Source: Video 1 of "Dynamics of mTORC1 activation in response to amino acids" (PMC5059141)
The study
The authors film a component of the nutrient-responsive kinase complex mTORC1 in living human cells, and study how the complex behaves when starved cells are given amino acids again.

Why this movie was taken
It follows mTORC1 and lysosomes together in the same live cells. HAP-1 cells (near-haploid human line) carry GFP on the endogenous RAPTOR, an mTORC1 subunit, and were transfected with mRFP-LAMP2, a lysosomal membrane protein. They were starved of amino acids and growth factors for about an hour; imaging began in starvation medium, which was replaced on stage by the same medium with amino acids (after 5 min by the video caption, 2 min by the figure legend). Widefield imaging, one frame every 10 s; the printed clock runs from 0 to 20 min, and it is not stated whether 0 is the start of imaging. Four panels, top to bottom: RAPTOR (grey), LAMP-2 (grey), merged (RAPTOR green, LAMP-2 red), and co-local, showing only the areas scored as overlapping. No scale bar in the frames.

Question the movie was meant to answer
How are RAPTOR and lysosomes distributed relative to each other before and after amino acids are added, and does this change over time?

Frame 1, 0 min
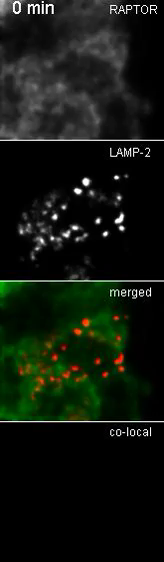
MTORC1 is a growth-promoting kinase complex, and its RAPTOR subunit recognises substrates and docks the complex on lysosomes. From other work, amino acids switch the Rag GTPases, held on the lysosomal membrane by Ragulator, into a state that binds RAPTOR. This brings mTORC1 close to Rheb, the activator that responds to growth factors. Without amino acids, GATOR1 keeps the Rags in their inactive state and most mTORC1 remains cytosolic. Restoring amino acids, with growth factors still absent, tests how quickly RAPTOR moves to lysosomes and whether it stays there.

The cells now look starved, with mTORC1 largely undocked. GFP-RAPTOR fills the cytoplasm as a weak, mottled haze and is dimmer in rounded areas that are probably nuclei. One cell expresses most of the visible mRFP-LAMP2, while its neighbours show RAPTOR but little or no LAMP2, as expected when RAPTOR is tagged at its own gene and LAMP2 is transfected. That cell's lysosomes are separate puncta, crowded on one side of the probable nucleus and sparser toward the cell's free edge. RAPTOR forms no matching bright spots, and the co-local panel is empty. A small lysosomal pool could still lie below the scoring threshold, hidden by out-of-focus cytosolic signal.

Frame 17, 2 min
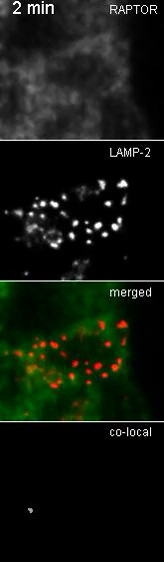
RAPTOR remains mostly cytosolic over these two minutes while the lysosomes keep moving, so mTORC1 shows no sustained docking yet. Its mottled haze still surrounds the dim, probable nucleus and gathers into no spots matching the LAMP2 puncta. Overlap is scored only as tiny specks that appear and vanish. The one present now lies in the crowded lysosomal cluster beside the nucleus, where RAPTOR haze is also relatively bright, so it could be chance overlap through the cell's depth or a brief, small docked pool.

Lysosomes rearrange around the nucleus within tens of seconds, some lining up or touching as elongated bodies and then appearing as separate puncta again. This probably reflects dynein and kinesin pulling them along microtubules, with brief contacts, although fusion and fission cannot be excluded. Starvation has therefore not immobilised them. Because the stated time of amino acid addition varies, this is best read as the starved baseline, or at most the very start of refeeding.

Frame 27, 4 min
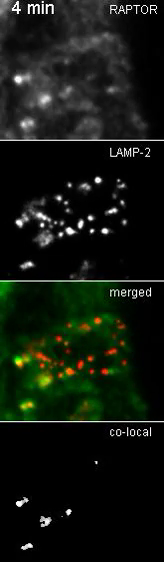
MTORC1 is now docking on lysosomes: RAPTOR begins to concentrate into spots around clock 3 min and forms bright foci within a few tens of seconds. These foci overlap LAMP2 structures, and the scored overlap has grown from flickering specks into several persistent patches. Such speed implies that existing cytosolic complexes are being captured, probably by Rags switched on as GATOR1 inhibition lifts, rather than new RAPTOR being made. This timing fits amino acid addition at 2 min better than at 5 min.

Docking is uneven. RAPTOR gathers mainly on the lysosomal cluster beside the nucleus and on a separate group nearby, whereas most bright puncta around and over the nucleus remain unscored. The foci therefore do not simply follow LAMP2 brightness, which argues against signal bleed-through. Lysosomes may differ in Rag–Ragulator content or activation, though focus could contribute. Much RAPTOR still fills the cytoplasm, so probably only a fraction has docked. Recruitment alone does not show kinase activity, especially without growth factors.

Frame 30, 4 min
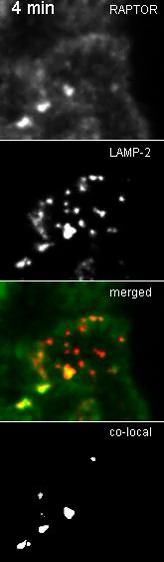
MTORC1 stays docked on a subset of lysosomes over these 30 s and is carried along as they move. Beside the nucleus, neighbouring LAMP2 bodies come together into an elongated structure and then a compact mass, and RAPTOR goes from faint spots to a bright focus on that mass. Two other RAPTOR-rich groups, farther from the nucleus, change shape along with their LAMP2 signal. This shared movement strengthens the case for real membrane docking over chance overlap.

The brighter focus could mean more RAPTOR captured by active Rags, or simply already loaded lysosomes gathering within one blurred spot; clustering and fusion cannot be told apart here. A separate focus at the outer edge of the perinuclear cluster, one of the first to form, fades within 10 s, but its LAMP2 body disappears with it, so the lysosome probably moved or left focus rather than releasing mTORC1. Most puncta around and over the nucleus still lack a RAPTOR focus, so recruitment remains selective half a minute on.

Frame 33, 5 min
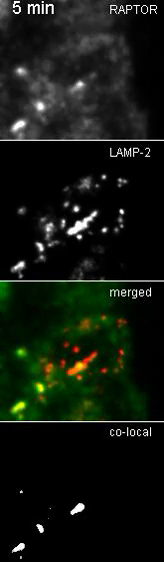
MTORC1 remains docked on the same few lysosomal groups, and the one beside the nucleus now shows how unevenly it is loaded. The compact LAMP2 mass holds together for about 20 s, then opens within one 10 s step into a beaded chain reaching toward puncta that lay nearby. This favours a cluster of separate lysosomes, probably pulled out along microtubules, over complete fusion, though tubulation is possible. RAPTOR stretches with the chain but stays strongest near its middle, leaving the far end nearly bare. The focus also dims as it spreads, so part of its earlier brightness probably came from crowding.

The two outer groups keep their RAPTOR. At the outer edge of the perinuclear cluster, RAPTOR and dim LAMP2 return together at the spot where both vanished about 40 s earlier. Probably the same loaded lysosome left focus and came back, keeping its mTORC1. Overlap at the nucleus's far edge lasts briefly and disappears. Most other puncta remain RAPTOR-poor, so docking is sustained but not visibly spreading.

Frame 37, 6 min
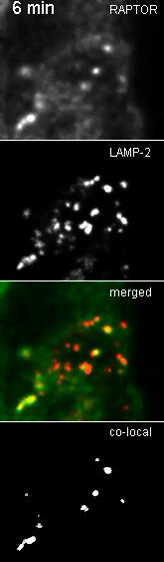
MTORC1 now occupies at least one more lysosomal site, across the nucleus toward the free edge, so docking is no longer confined to the earlier groups. A pair of LAMP2 bodies there is already bright while RAPTOR is only a faint smudge; over the next 20 s they draw together and RAPTOR rises to a sharp focus that persists. Because LAMP2 came first, local capture by active Rags is more likely than a loaded lysosome drifting into focus, although a loaded one could have joined them.

Beside the nucleus, the beaded chain contracts into a branched cluster, then separates into two main bodies, each carrying RAPTOR, unequally by the end. This supports a cluster of separate lysosomes, with mTORC1 staying docked as they part, though fission remains possible.

The outermost group remains heavily loaded. Its inner neighbour loses its RAPTOR focus as its LAMP2 body disperses or moves off, so this is not clear undocking. Many other lysosomes still lack RAPTOR.

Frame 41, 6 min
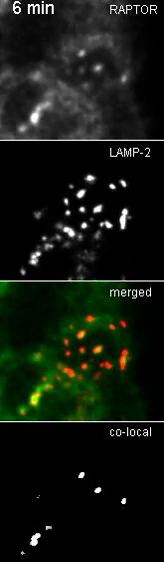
MTORC1 stays docked on a minority of lysosomes, but its distribution among them shifts over these 40 s. The newly loaded site toward the free edge is lost within the first 10 s, and its LAMP2 body goes too, so the lysosome probably moved. An elongated LAMP2 body nearby carries only weak RAPTOR at first, and a compact body there holds a clearer focus by the end. At the nuclear margin nearest the free edge, LAMP2 bodies gather into an elongated structure, and RAPTOR then strengthens on part of it. This probably reflects continued capture by active Rags, although crowding could contribute.

By contrast, a paired LAMP2 body over the nucleus stretches, bends and separates into two bright bodies while its RAPTOR focus fades. Since LAMP2 stays sharp, simple loss of focus is less likely than before; this is the clearest hint so far of undocking, though RAPTOR may only have spread below detection. A neighbouring focus persists, somewhat dimmer.

The heavily loaded outermost group breaks from a rod into several puncta carrying unequal RAPTOR, again favouring clustered lysosomes. The isolated lysosome nearby brightens and dims in both signals together, probably crossing the focal plane.

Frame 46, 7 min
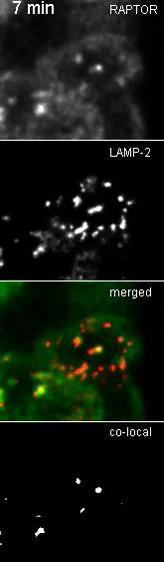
MTORC1 stays docked on a selective set of lysosomes, and physical contact does not even out its loading. Over the nucleus, a RAPTOR-poor lysosome approaches a loaded one over about 30 s and joins it as a single elongated LAMP2 body. RAPTOR stays on the original end and the newcomer remains nearly bare. This suggests tethering without full membrane mixing, or RAPTOR held locally by active Rags.

At the free-edge margin, overlap shrinks from a patch to a speck as the elongated LAMP2 group breaks up and stays bright. The recent gain there was therefore short-lived, either through partial release or because crowding had inflated it. The outermost group keeps the strongest RAPTOR while reshaping.

Near that group, a RAPTOR focus persists with only slight or adjacent LAMP2. It may mark a lysosome with little tagged LAMP2, perhaps in a neighbouring cell, so the overlap panel could undercount docking. The row of lysosomes along the nucleus remains largely unloaded.

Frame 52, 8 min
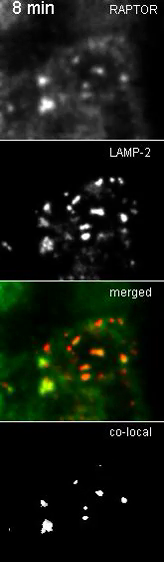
MTORC1 now occupies more lysosomes than a minute ago, though unevenly and with the outermost groups still the most heavily loaded. Toward the free edge, two LAMP2 puncta are replaced by one larger body, and RAPTOR appears there and persists for about 30 s. This fits continued capture by active Rags, helped by crowding or arrival of a loaded lysosome.

Not every gain is docking. At the nucleus's far rim, RAPTOR appears as blurred LAMP2 sharpens and weakens as it blurs again, so a loaded lysosome probably crossed the focal plane. In the outer region, a second strong RAPTOR focus appears with a dim LAMP2 body, probably having moved in; the sharper punctum beside it stays RAPTOR-poor, again separating docking from LAMP2 abundance.

The joined lysosomes over the nucleus remain together for the whole minute. RAPTOR stays concentrated at the original end without losing brightness, and spreads only slightly along the body at the last step. A minute of contact has therefore not evened out their loading, which favours tethering without full membrane mixing, or RAPTOR held locally by active Rags.

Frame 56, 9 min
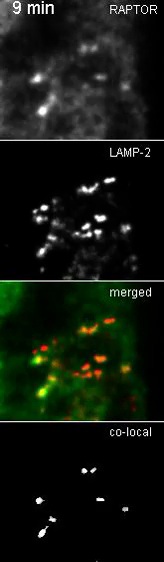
MTORC1 stays docked on a small, shifting set of lysosomes, and much of the apparent gain and loss over these 40 s comes from their movement. In the outermost group, RAPTOR and LAMP2 blur and dim together for about 20 s, then return together as a bright rod, so these lysosomes probably left focus still loaded. At the nucleus's far rim, a RAPTOR focus emerges where both signals had been hazy, then stretches and splits into two along with its LAMP2 body. Loaded lysosomes gathering or coming into focus explain this at least as well as new capture; a brighter LAMP2 body nearby stays RAPTOR-poor.

Over the nucleus, the joined LAMP2 body extends into a beaded chain and RAPTOR thins to a faint streak; as it shortens, RAPTOR partly reconcentrates and scored overlap returns. This weakens my earlier hint of undocking from a similarly stretching body, since spreading alone can push RAPTOR below threshold. The sharp lysosomes just below lose their small overlaps, so slight release there remains possible.

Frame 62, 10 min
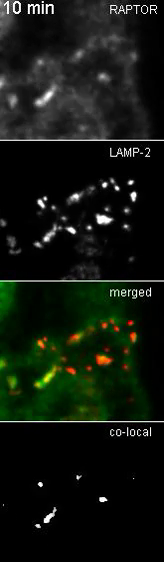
MTORC1 stays docked, but over this minute it is mostly redistributed as lysosomes gather and part, with no clear net rise in recruitment. Over the nucleus, neighbouring LAMP2 bodies join into a curved structure and then a compact mass. RAPTOR there nearly disappears against the haze, then returns as a tight focus over about 30 s and persists. The recovery fits crowding of loaded lysosomes, renewed capture by active Rags, or both, and again shows that a vanished focus need not mean undocking.

In the outermost group, two RAPTOR foci blur, converge and end as one rod along an elongated LAMP2 body, so the complex travels with these lysosomes. At the nucleus's far rim, both signals become hazy together, so the shrinking overlap there is probably loss of focus.

Toward the free edge, a RAPTOR focus fades within 10 s as its LAMP2 body shrinks to roughly a quarter of its signal. The loaded lysosome probably moved away or left focus, so this is not evidence of release. Several sharp puncta near the nucleus's rim and free edge carry little RAPTOR, so selectivity persists.

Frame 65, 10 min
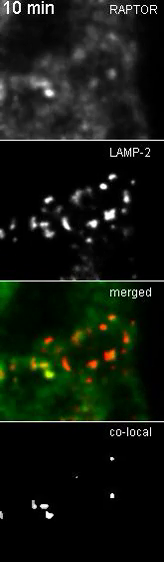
MTORC1 stays docked through another 30 s of lysosome movement, and its strongest pool remains in the outermost group. The rod there breaks into an intensely RAPTOR-positive body and a weaker one, then rearranges into several adjoining bodies, with RAPTOR still brightest on one. Unequal loading after separation again favours a cluster of distinct lysosomes, reshaped by motor pulling, although fission remains possible. A bright, elongated lysosome just beside this group stays almost bare, so proximity to loaded neighbours is not enough for docking.

Over the nucleus, the compact LAMP2 mass stretches and then contracts, keeping a smaller, dimmer RAPTOR focus. Smaller lysosomes alongside it join into one body with only faint RAPTOR, showing again that LAMP2 crowding alone does not create a strong focus.

At the nuclear margin, a RAPTOR focus and its LAMP2 punctum disappear together and return together within about 20 s, while a brighter neighbour stays in view and bare. A loaded lysosome probably left focus or moved and came back, still carrying mTORC1. At the far rim both signals blur together, probably from defocus. Recruitment shows no clear net change.

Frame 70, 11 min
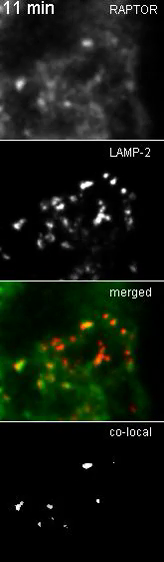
Docked mTORC1 falls sharply and then partly recovers over these 50 s. Scored overlap drops to about a third of its level a minute ago, although LAMP2 across the cell dims only slightly. The once-brightest outermost group loses its intense RAPTOR focus; its LAMP2 bodies also become hazy and scatter, so dispersal and defocus explain that loss as well as release does. A lysosome farther out dims and then brightens in both signals together, consistent with a loaded lysosome leaving and re-entering focus.

Much of the rebound comes from the nucleus's far rim, where hazy LAMP2 resolves into a beaded chain that contracts into a compact rod, and from that outer lysosome. RAPTOR stays faint on the rim chain, then becomes a bright focus within the final 10 s. This probably reflects crowding of already loaded lysosomes, though rapid capture by active Rags could add to it.

Over the nucleus, the brightest LAMP2 mass repeatedly branches, separates and regroups while keeping only a thin RAPTOR streak, so clustering alone still does not produce a strong focus. mTORC1 remains on a minority of lysosomes, below its level of a few minutes ago.

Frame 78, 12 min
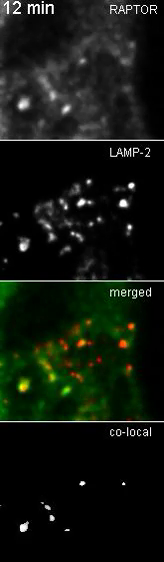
MTORC1 stays docked over these 80 s, but its strongest pool shifts back to the outer lysosomes, where LAMP2 puncta line up into a chain carrying several RAPTOR foci. The chain gathers into a loaded patch within about 10 s, then separates. By the end, RAPTOR is brightest on a compact outermost lysosome or cluster and on a nearby body with only dim LAMP2. Gathering or refocusing of loaded lysosomes probably explains much of this, though further capture by active Rags could add to it.

At the nucleus's far rim, the recent bright focus fades as its LAMP2 body blurs, so that peak was transient and its loss is not clear release.

Over the nucleus, the bright LAMP2 mass opens into an angled chain and divides into two bodies. One moves toward the free edge and briefly carries a modest RAPTOR focus; the other keeps only a little. This unequal loading again favours separable lysosomes, although fission remains possible.

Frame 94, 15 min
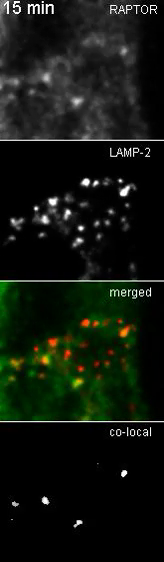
Lysosomal mTORC1 keeps weakening, continuing a decline from its peak at about 4-7 min while amino acids are presumably still present. The strong outermost RAPTOR focus lasts about another minute and then disappears as its LAMP2 body disperses or defocuses. A second bright focus, with almost no LAMP2, lasts about 20 s and also vanishes. Around clock 14 min only one to three overlaps are scored, about a fifth of the peak area. Bright LAMP2 then covers about half its earlier area, so focus or fading of that marker explains part of the drop. When LAMP2 brightens again by 15 min, however, overlap regains only about half its peak. Partial release to the cytosol is therefore plausible. The cytosolic haze has dimmed by less than a tenth, so GFP bleaching probably contributes little.

Selective docking continues. Lysosomes along the nuclear margin line up into a very bright, nearly RAPTOR-free rod; RAPTOR then appears on one compact body beside it and fades within about 20 s as the group breaks up. By 15 min, modest foci return beside the nucleus, below it and near the free edge, suggesting renewed capture by active Rags or arrival of loaded lysosomes rather than complete shutdown.

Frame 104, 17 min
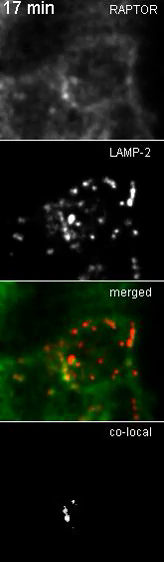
MTORC1 docking continues to wane: most RAPTOR foci beside the nucleus, below it and near the free edge fade over about a minute, leaving scored overlap almost empty before a single group returns. Near the free edge, RAPTOR on an elongated lysosomal body weakens to about half while LAMP2 stays equally bright, and the lysosomes gathering along that nuclear margin remain bare. This favours partial release into the cytosol. In other work, amino acids loosen the Rags' hold on the lysosomal Ragulator complex, so RagC-containing dimers cycle off the lysosome (PMC9481461); such cycling could help mTORC1 leave, but nothing here reports it. The perinuclear LAMP2 bodies become hazy as their foci fade, so defocus explains part of the loss there.

By clock 17 min, hazy lysosomes beside the nucleus resolve into a beaded chain, and RAPTOR brightens along it within the last steps. Refocusing or crowding of loaded lysosomes is likely, with renewed capture possible. The compact, brighter LAMP2 body beside the chain stays RAPTOR-poor, so selectivity persists. This recovery, with cytosolic haze only about a tenth dimmer than at the start, makes GFP bleaching a poor sole explanation for the decline.

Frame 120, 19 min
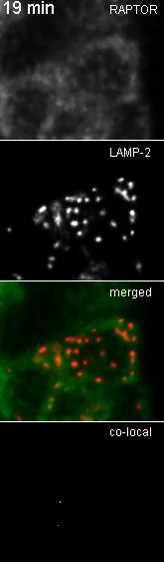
MTORC1 has now largely left its visible lysosomal sites, and RAPTOR looks almost as diffuse as it did in starvation. The decline includes one last burst: the loaded chain beside the nucleus contracts into a compact, mottled LAMP2 mass, and RAPTOR condenses into a single bright focus by about clock 18 min. Crowding of loaded lysosomes probably explains much of that peak, though further capture by active Rags is possible. Within about 30 s the focus shrinks sharply while a bright LAMP2 body remains there, which favours release, helped by dispersal of the group.

At the nucleus's far rim, a second bright focus rises over about 20 s and is gone 10 s later, although its LAMP2 signal barely changes in brightness. This is a clear candidate for rapid release, but the LAMP2 body changes shape, so RAPTOR may have spread or lysosomes may have exchanged places. Smaller foci appear farther from the nucleus and on a very bright lysosome near the free edge, and fade in turn.

By clock 19 min only specks of overlap are scored although many LAMP2 puncta are sharp, so defocus cannot explain the general loss. Bleaching is a poor sole cause, given the bright foci a minute earlier. Recruitment therefore looks transient; a weak docked pool may persist, and lost docking does not show that the kinase is off.

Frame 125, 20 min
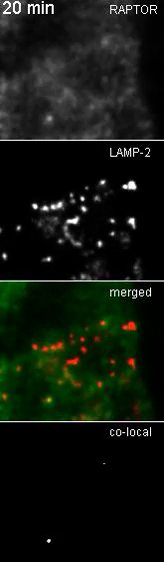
MTORC1 remains mostly cytosolic, with only small, short-lived foci, so the movie ends close to, but not quite at, the starved distribution. RAPTOR condenses into a weak focus on hazy LAMP2 bodies beside the nucleus and fades within about 30 s. A second focus then strengthens farther from the nucleus as dim LAMP2 there becomes a compact punctum. Gathering or refocusing of loaded lysosomes could produce this, but a little continued capture by active Rags is also possible. A typical lysosome still carries about twice the faint RAPTOR excess over nearby cytoplasm that it had in starvation, too weak to be scored, so a small docked pool probably persists.

Lysosomes remain mobile: puncta at the free-edge corner gather into one very bright body, and others form a curved chain beside the nucleus. Both stay nearly RAPTOR-free, so neither crowding nor abundant LAMP2 restores strong docking.

Overall, recruitment begins within a minute or so of probable amino acid addition, stays selective, and declines gradually from a peak at about 4-7 min. The cause is unresolved: Rag cycling or amino acid feedback might contribute. Missing growth factors are unlikely to be the sole cause, because in the study's companion film foci also wane when insulin and EGF are added with the amino acids. Kinase activity was not measured.

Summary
MTORC1 senses amino acids by docking on lysosomes. From other work, amino acids switch the Rag GTPases on the lysosomal membrane into a form that binds RAPTOR, bringing the kinase near its activator Rheb. In the starved cell (0-2 min), RAPTOR was diffuse in the cytoplasm, while LAMP2-marked lysosomes moved actively with almost no scored overlap. From about 3 min, RAPTOR condensed within tens of seconds onto some lysosomes, fast enough to imply capture of existing complexes. Scored overlap peaked at about 4-7 min, with several groups strongly loaded; at 9 and 12 min docking persisted at shifting sites but covered less area. Lysosomes gathered, stretched and separated, carrying RAPTOR with them, so individual foci rose and fell through crowding and focus as well as probable capture and release. The decline was gradual and uneven: overlap was down to about a fifth of its peak near 14 min, recovered briefly near 15 min, and fell again despite bright foci near 18 min. By 19-20 min RAPTOR was again mostly diffuse, although many lysosomes stayed sharp. Kinase activity was not measured.

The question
Before amino acids took effect, RAPTOR was cytosolic and essentially separate from lysosomes (0 min: no scored overlap). Afterwards, part of it concentrated strongly on a minority of lysosomes, about a third of the visible puncta at most, while much stayed cytosolic (5, 9 and 12 min). Lysosomes without scored overlap also gained a faint RAPTOR excess, so docking was probably broader than the thresholded panel shows. The strong foci then almost disappeared (20 min: one small focus and a speck), but the faint excess stayed about twice its starved level. The movie therefore answers clearly, for this cell, that strong recruitment is rapid, partial and transient. In the companion films, starvation medium alone gave no foci and amino acids gave foci that later waned, with or without insulin and EGF. The trigger is thus amino acids rather than the medium change, and missing growth factors are unlikely to be the sole cause of the decline. Timing is answered only partly: those foci appeared one to three minutes after addition, which suggests addition near 2 min here. One cell carries most of the tagged LAMP2, and defocus may exaggerate the decline; bleaching probably adds little, since the cytosolic haze dimmed only about a tenth.

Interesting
1. Lysosomes differ in loading: bright LAMP2 bodies stay RAPTOR-poor near loaded ones (5, 12 min). Some may have less active Rag-Ragulator or differ in maturity. Confidence is high for the unevenness, low for its cause. Test by imaging tagged Ragulator, RAPTOR and a pH or protease reporter together.

2. Strong RAPTOR foci often form as lysosomes gather. Clustering could favour docking, or merely sum their signals; I favour summation for many peaks, with moderate confidence, because some clusters stay nearly bare. Test by measuring RAPTOR per lysosome in fast 3D super-resolution, with and without forced clustering or microtubule depolymerisation.

3. Adjoining lysosomes often keep unequal RAPTOR and separate again, suggesting tethering rather than full fusion. One joined pair kept its RAPTOR at one end for more than a minute (7-8 min). Confidence is moderate, because local retention by active Rags would look the same. Test by loading lysosomes with two differently labelled dextrans to track content mixing, and photoactivating a LAMP2 tag to track membrane mixing.

